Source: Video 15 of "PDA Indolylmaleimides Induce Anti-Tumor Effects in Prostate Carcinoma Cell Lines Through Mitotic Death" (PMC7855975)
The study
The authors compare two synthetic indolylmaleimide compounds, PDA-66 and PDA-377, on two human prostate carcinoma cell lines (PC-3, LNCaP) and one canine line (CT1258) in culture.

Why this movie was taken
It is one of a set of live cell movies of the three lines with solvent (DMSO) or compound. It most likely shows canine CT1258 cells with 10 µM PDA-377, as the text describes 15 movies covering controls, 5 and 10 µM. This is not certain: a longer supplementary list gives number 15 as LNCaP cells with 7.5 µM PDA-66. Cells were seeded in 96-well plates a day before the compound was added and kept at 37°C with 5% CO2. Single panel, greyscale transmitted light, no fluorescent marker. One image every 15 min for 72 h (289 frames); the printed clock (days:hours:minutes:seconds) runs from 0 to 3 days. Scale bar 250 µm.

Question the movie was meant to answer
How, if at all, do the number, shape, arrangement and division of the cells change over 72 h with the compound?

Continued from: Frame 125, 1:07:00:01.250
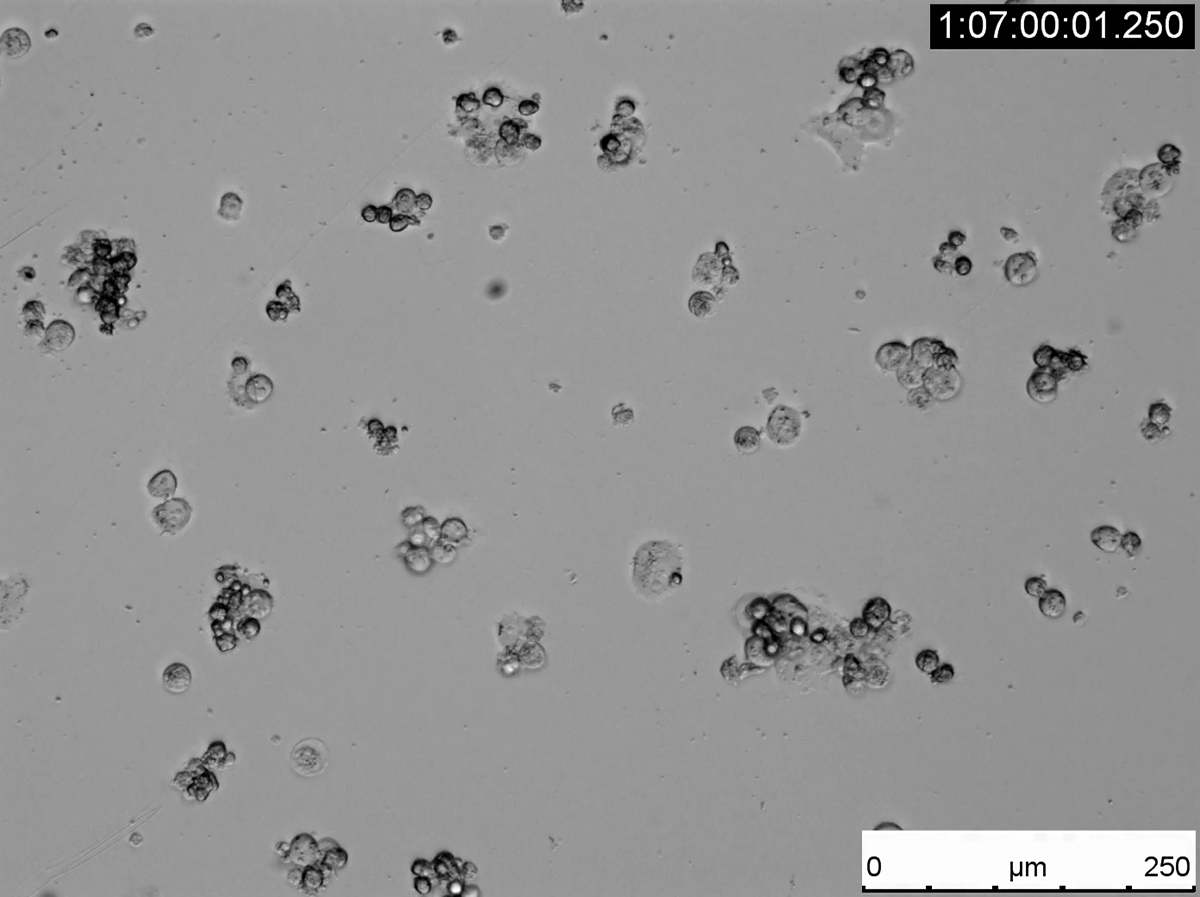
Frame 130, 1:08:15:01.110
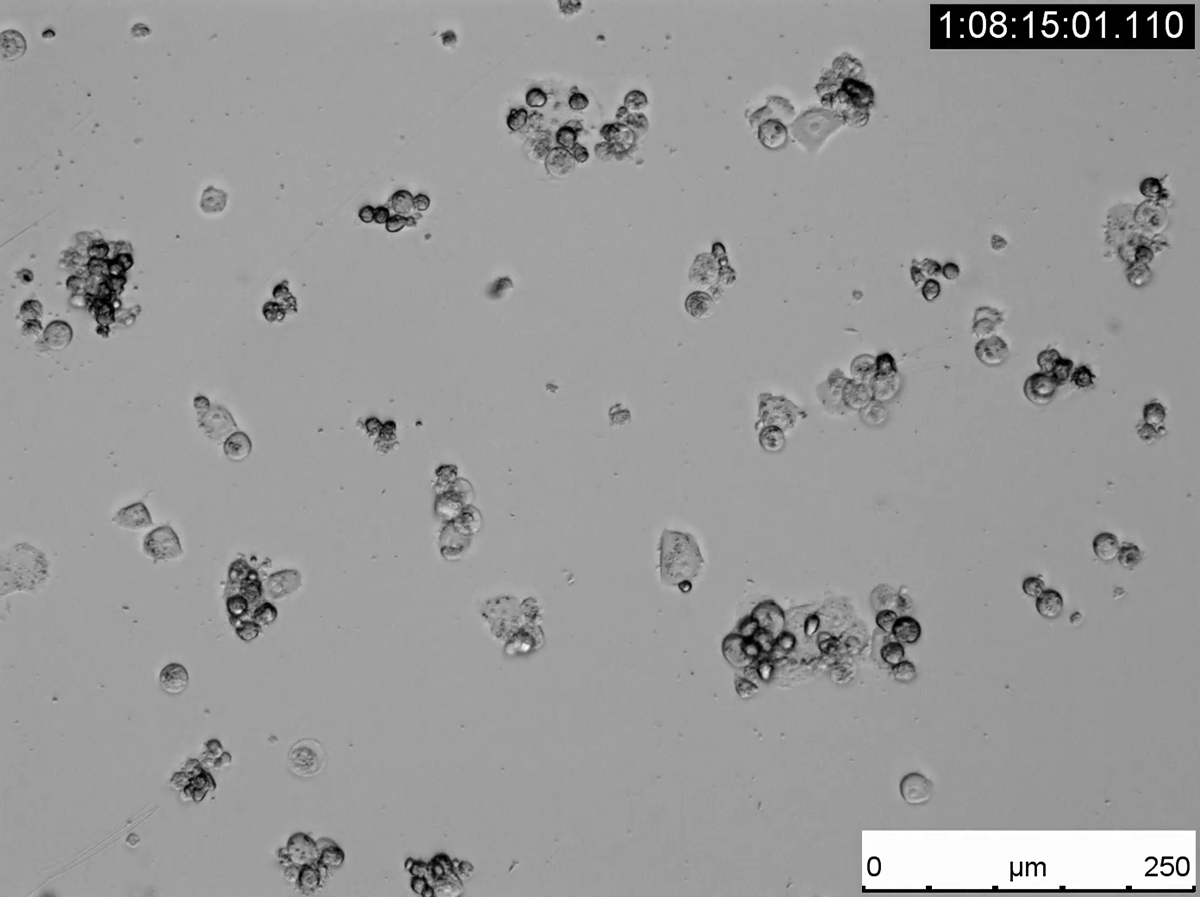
The surviving cells are re-adhering and pulling hard on one another, and rounding again proves reversible. On the left, the two members of a compact pair flatten into angular shapes by 32:15 without dividing. The large granular cell above the central clump likewise becomes polygonal while towing its small dark body. These cells can still build adhesions and protrude, so their earlier rounded shape was neither death nor lasting mitotic arrest.

At the upper right, a large round cell shifts roughly 70 µm in 15 min to a cluster, then moves off with a pale, spread partner. It was probably hauled rather than crawling alone. Fine strands stretch from the cluster toward this pair at 32:00, consistent with retraction fibres or tethers.

Contraction also draws the separate dark pair into the central clump by about 31:45, and two upper clusters meet. Other dark groups and the ruptured-looking cell barely change, so activity remains uneven. I see no clear division or new death.

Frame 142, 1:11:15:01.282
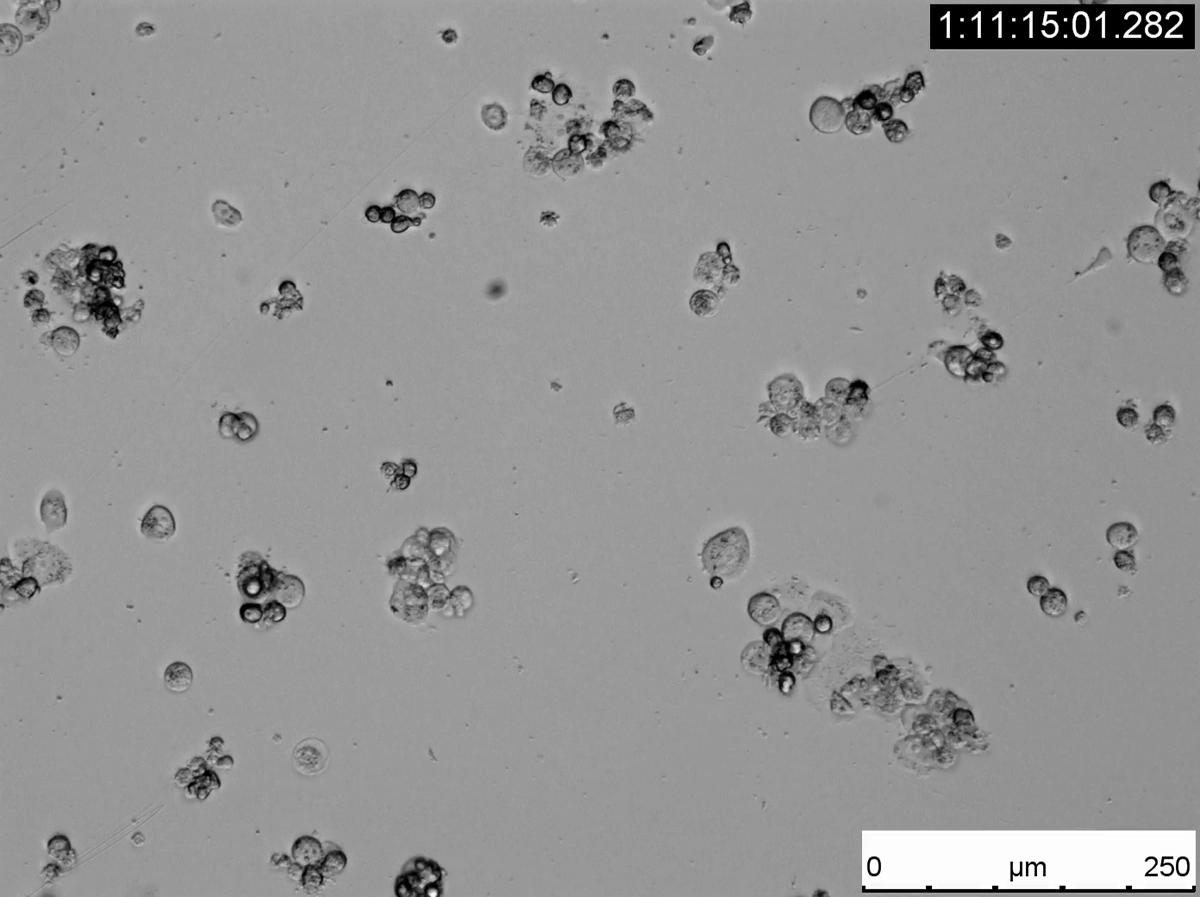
The surviving cells keep switching between gripping, crawling and rounding, and this again regroups the population without a clear division. The isolated, compact cell at the lower right keeps crawling toward the central clump, flattens at times from about 32:45 and reaches its margin by about 34:00, where it spreads. A round outline in one frame therefore need not mean arrest or death; this cell is viable and motile. At the upper right, cells spread at 33:15 into long, thin processes, showing vigorous protrusion, but by 35:15 a large round cell again sits against the compact group.

Meanwhile the central clump stretches apart over a thin, flat sheet, while the granular cell to its left crawls into the neighbouring column. A pale cell with a round partner reaches a dark group by 33:15, and the group then moves leftward, probably hauled, leaving a spiky, dying-looking cell behind.

On the left, an elongated granular cell rounds beside its partner, making a touching round pair without cytokinesis. The ruptured-looking cell remains inert.

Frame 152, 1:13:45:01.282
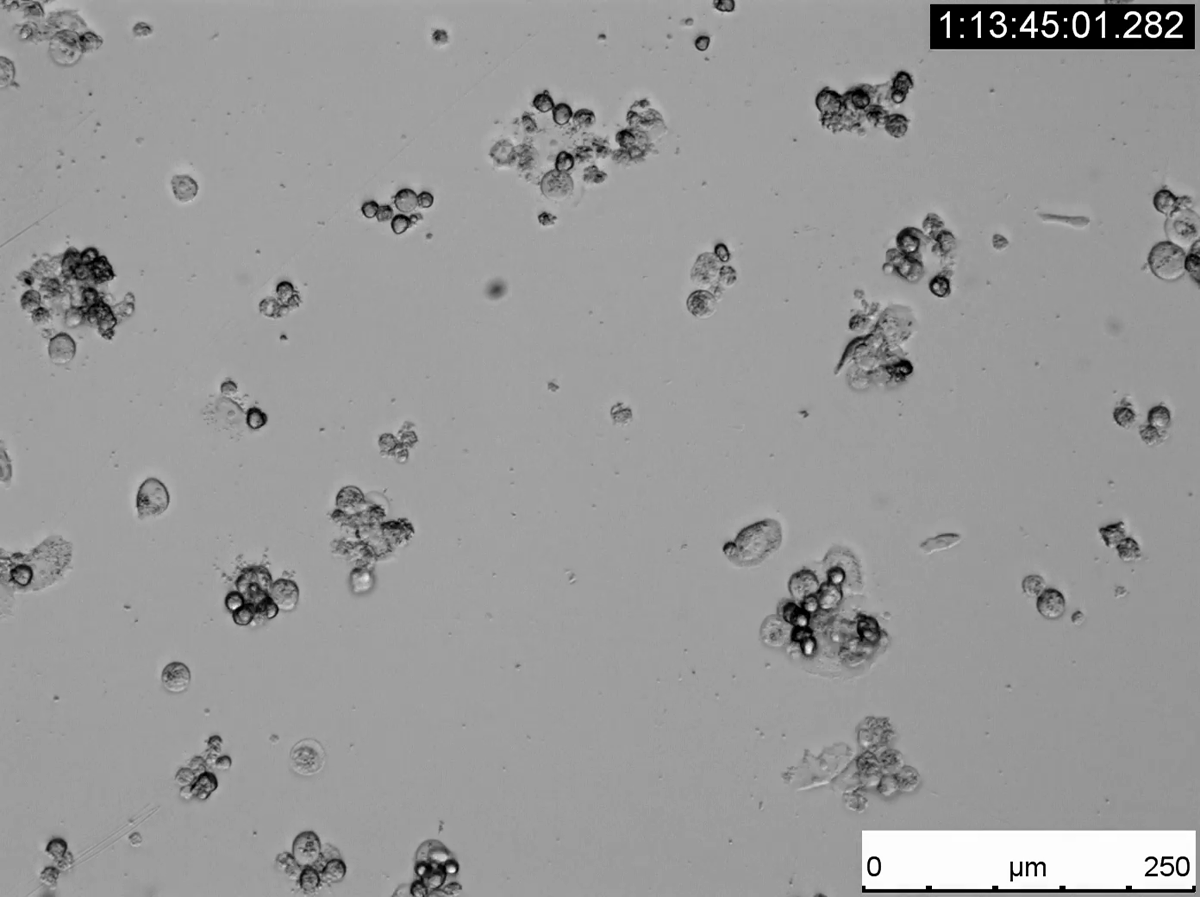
Traction from spread cells now breaks some groups apart and joins others, while two rounded cells probably die. In the upper right, cells strung between two groups at 36:30 pull out fan-like edges at opposite ends of a thin strand. By 37:00 the groups have fused at the upper side, and the small lower fan has come free and crawls away. The fan is probably a small cell or a motile cell fragment; its release would let the tense strand recoil.

The central chain also splits: its lower group crawls off by 35:45 and later spreads a broad sheet, while the middle part is drawn into the main clump. On the left, one member of the round pair spreads very thinly, so its rounding too was reversible.

The large smooth cell of the top-right cluster collapses between 36:45 and 37:00 into a ring of blebs, and by 37:45 a dark, rounded body is forming in its place. Such sudden blebbing with lost volume fits rupture or apoptosis better than mitotic exit, though a violent contraction could look similar. In the right-hand pair, a smooth cell turns dark and angular by 37:15, probably dying. I see no clear division.

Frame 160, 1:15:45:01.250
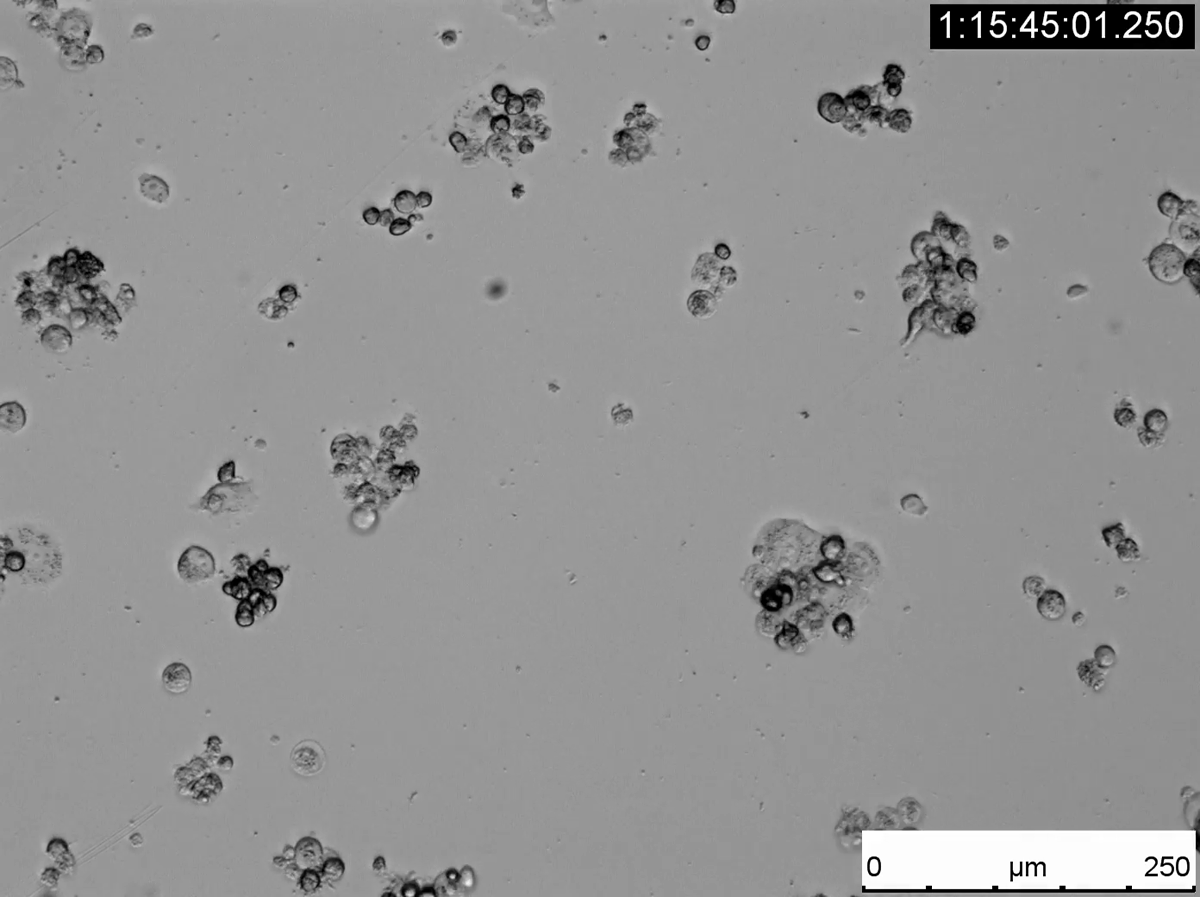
The surviving cells keep coupling protrusion to contraction, which fuses some groups while others are pulled apart. In the upper right the two groups join by 38:00 and tighten into one column, which keeps a thin tail. The large granular cell above the central clump reaches it by 38:45 and flattens into a broad sheet, still carrying its dark body. By contrast, the upper-central cluster splits by 38:30, and its left part moves away over a thin, spread cell.

A fully spread cell probably dies suddenly. It lies thin above the lower group at 39:00, is a knobbly, blebbing mass by 39:15, and then slides nearly 100 µm to the right in each of the next two intervals with a smooth round body attached. Spread cells can thus lose their grip within 15 min, and this fast transport is probably drift. The collapsed cell of the top-right cluster regains a smooth but smaller and darker outline by 38:30, so its fate is unclear.

Two very small crawlers survive alone. One lengthens to about 55 µm by 39:00 and recoils to a compact form by 39:30, so its cytoskeleton still works. They could be small cells or enucleate fragments, which are known to crawl. At upper left a solitary compact cell elongates and moves, again showing that a round shape can be reversible. I see no clear division.

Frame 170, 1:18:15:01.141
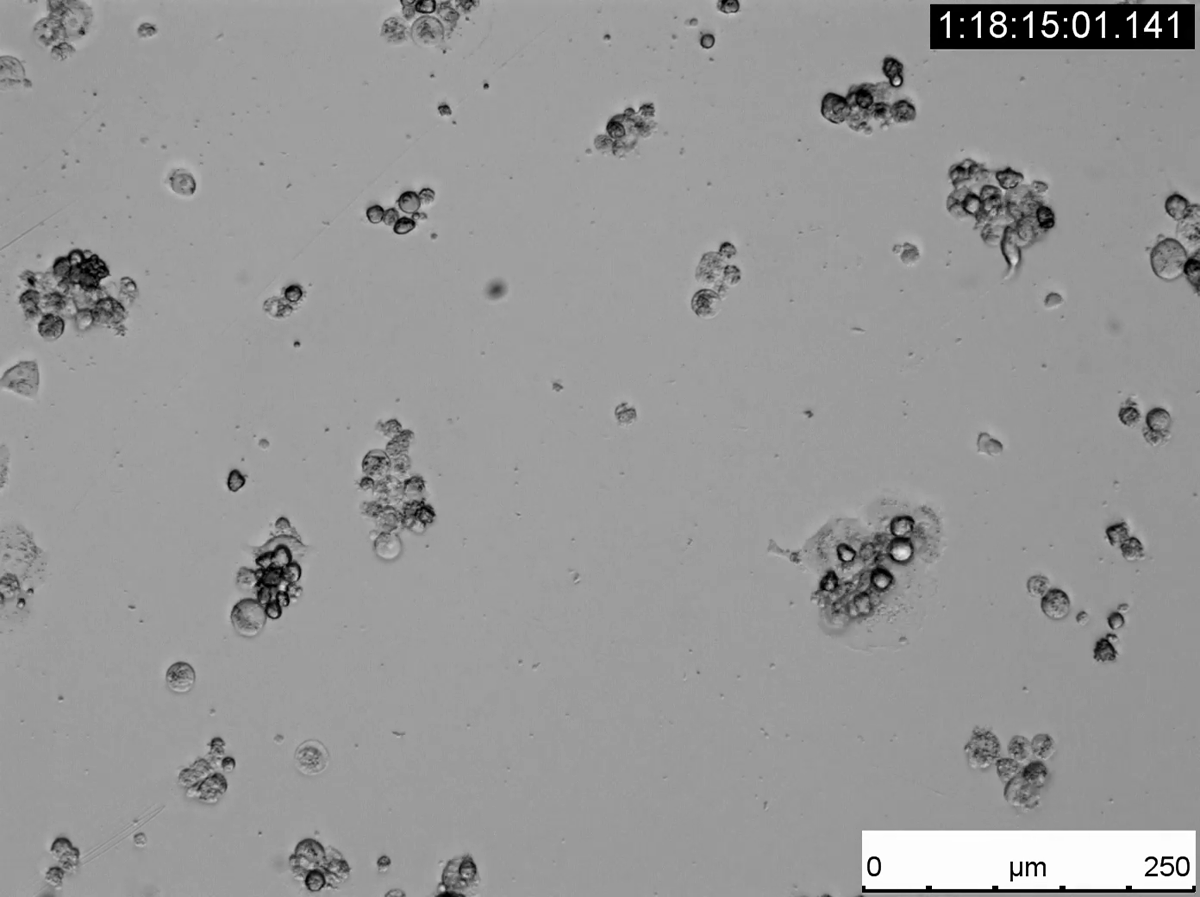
The surviving cells turn adhesion and contraction into whole-group travel, because spread members drag their rounded partners. The upper-central cluster is carried roughly 100 µm to the top edge on a thin sheet, while the upper-right column shortens and shifts up and right, trailing its tail. The central clump flattens into a broad lamella beneath its round cells, and by 42:15 a thin, branched strand remains at its left edge, probably a retracting tail still stuck to the plastic.

Contacts remain selective and brief. On the left, a granular cell leaves its dark cargo behind and joins the dark cluster by about 41:30, as the large round neighbour is drawn in. A small crawler near the central clump stretches, then recoils about 50 µm forward, so it is actively migrating; another touches the column near 41:00 and leaves.

The round cell at the left edge flattens without dividing. At lower right, a granular cell turns dark and spiky, probably dying. I see no clear division.

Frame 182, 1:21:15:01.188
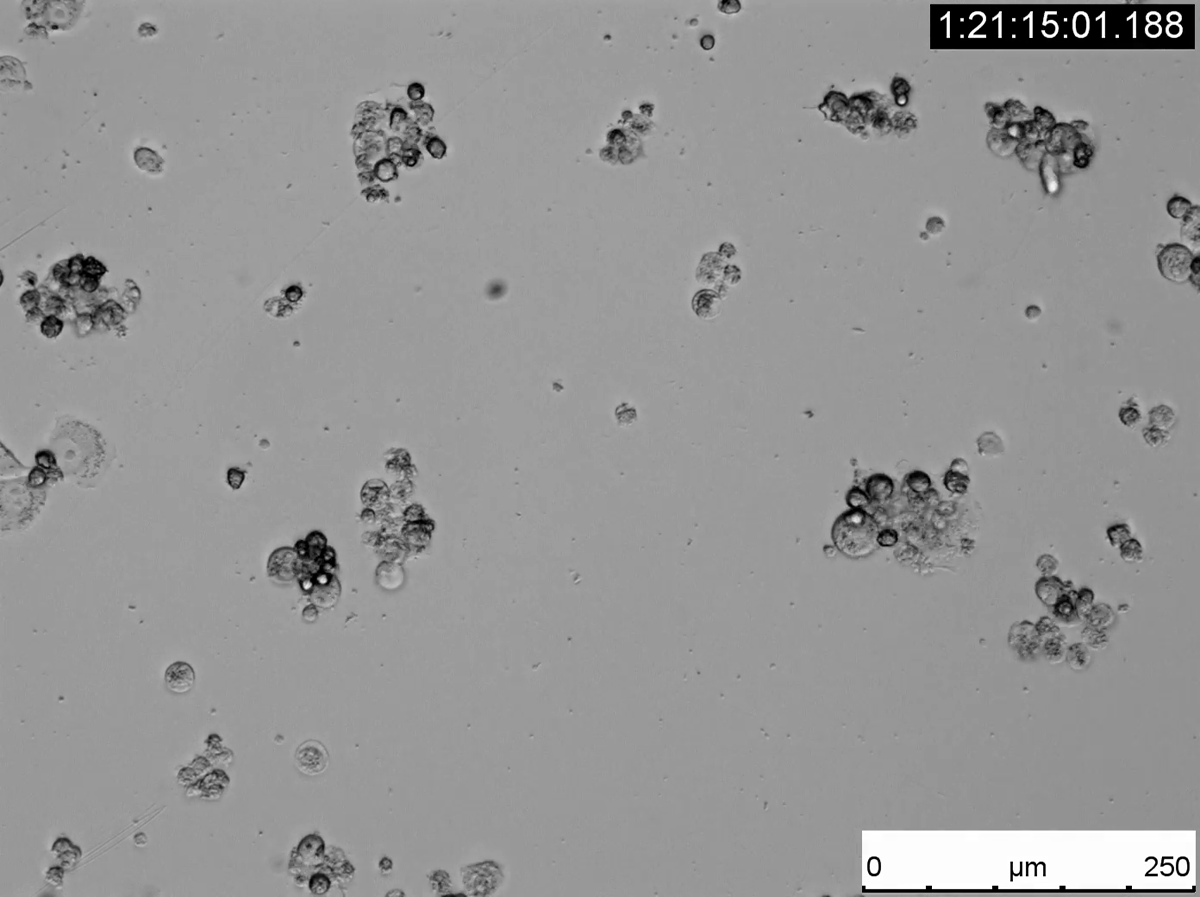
The surviving cells still generate traction strong enough to reverse the course of whole groups and sweep inert cells into them. The upper-central cluster turns back from the top edge, crawls down, reaches the small group of dark round cells by about 44:15 and absorbs it. The lower-right group likewise climbs roughly 100 µm and gathers in the round pair and probably the spiky, dying-looking cell. Clumps thus grow by collection, without needing proliferation.

The central clump sheds its leftover strand by 42:45, consistent with a retracting tail. Its left-hand sheet then gives way to a giant round cell between 43:15 and 43:45, probably the same cell rounding up. This could be mitotic entry of a polyploid cell or loss of adhesion; it stays round and undivided to 45:15. A small crawler touches the clump's opposite side and later separates.

In the right-hand group, a smooth round cell turns pale and granular by 42:45 and stays so, suggesting membrane rupture and death. At the left edge, cells spread very thinly around dark bodies. I see no clear division.

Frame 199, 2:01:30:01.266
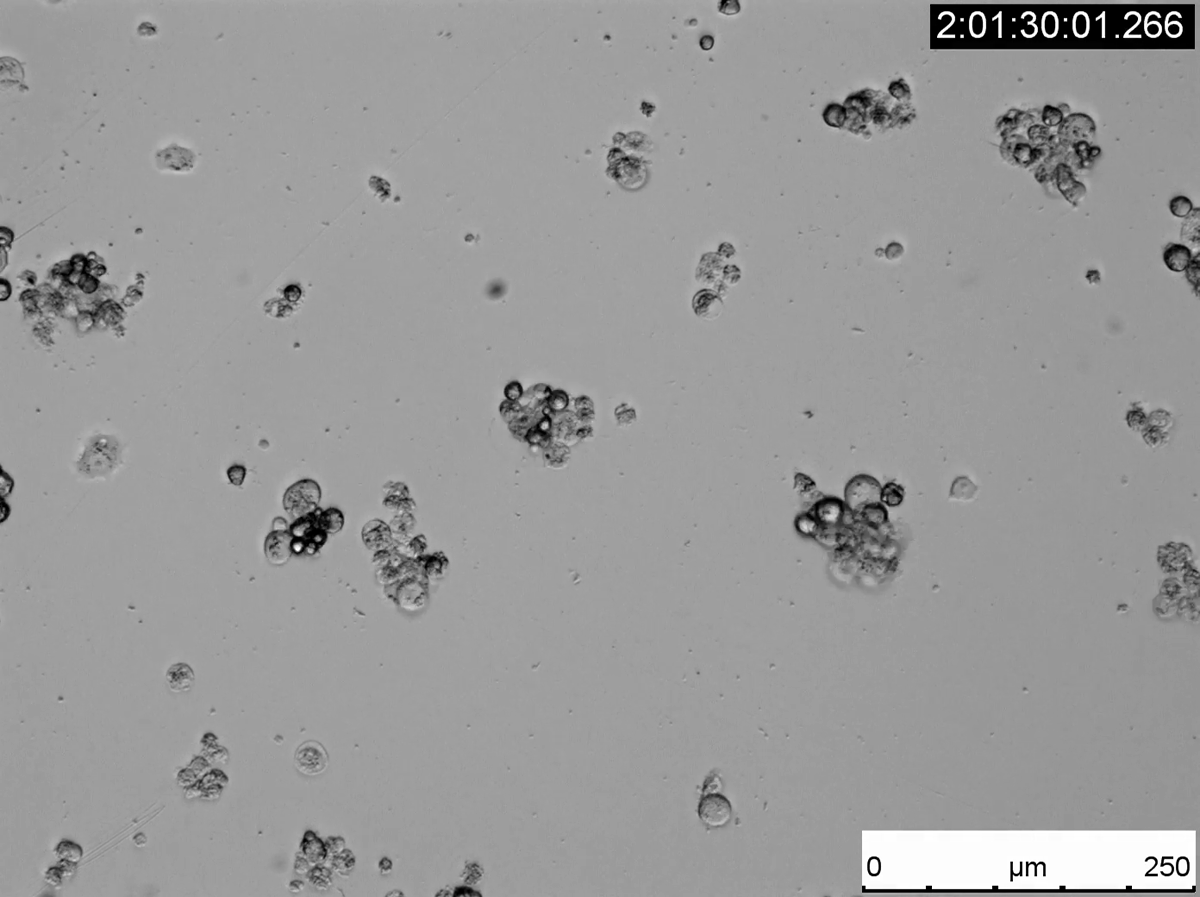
The surviving cells still move whole groups, and they now also leave inert material behind, so collection is selective. The upper-central cluster turns again, first upward until 46:00, then right and down, ending about 230 µm from its start. Thin sheets reach out from its margin at 47:30 and 48:45, so a few spread cells probably supply the traction while rounded ones ride along. A small granular group stays where the cluster was, probably dead or too weakly attached to follow.

The lower-right group absorbs the separate dark pair by 46:45, then slips past the right edge, so its decline in view is not death.

Contraction dominates elsewhere: the central clump loses its broad sheet and heaps up by 48:00. Its giant cell, probably the same one, remains round and undivided almost 6 h after rounding. At the left edge, the thin cells retract around their dark bodies by 46:00, and a granular cell later crawls in alone. I see no clear division.

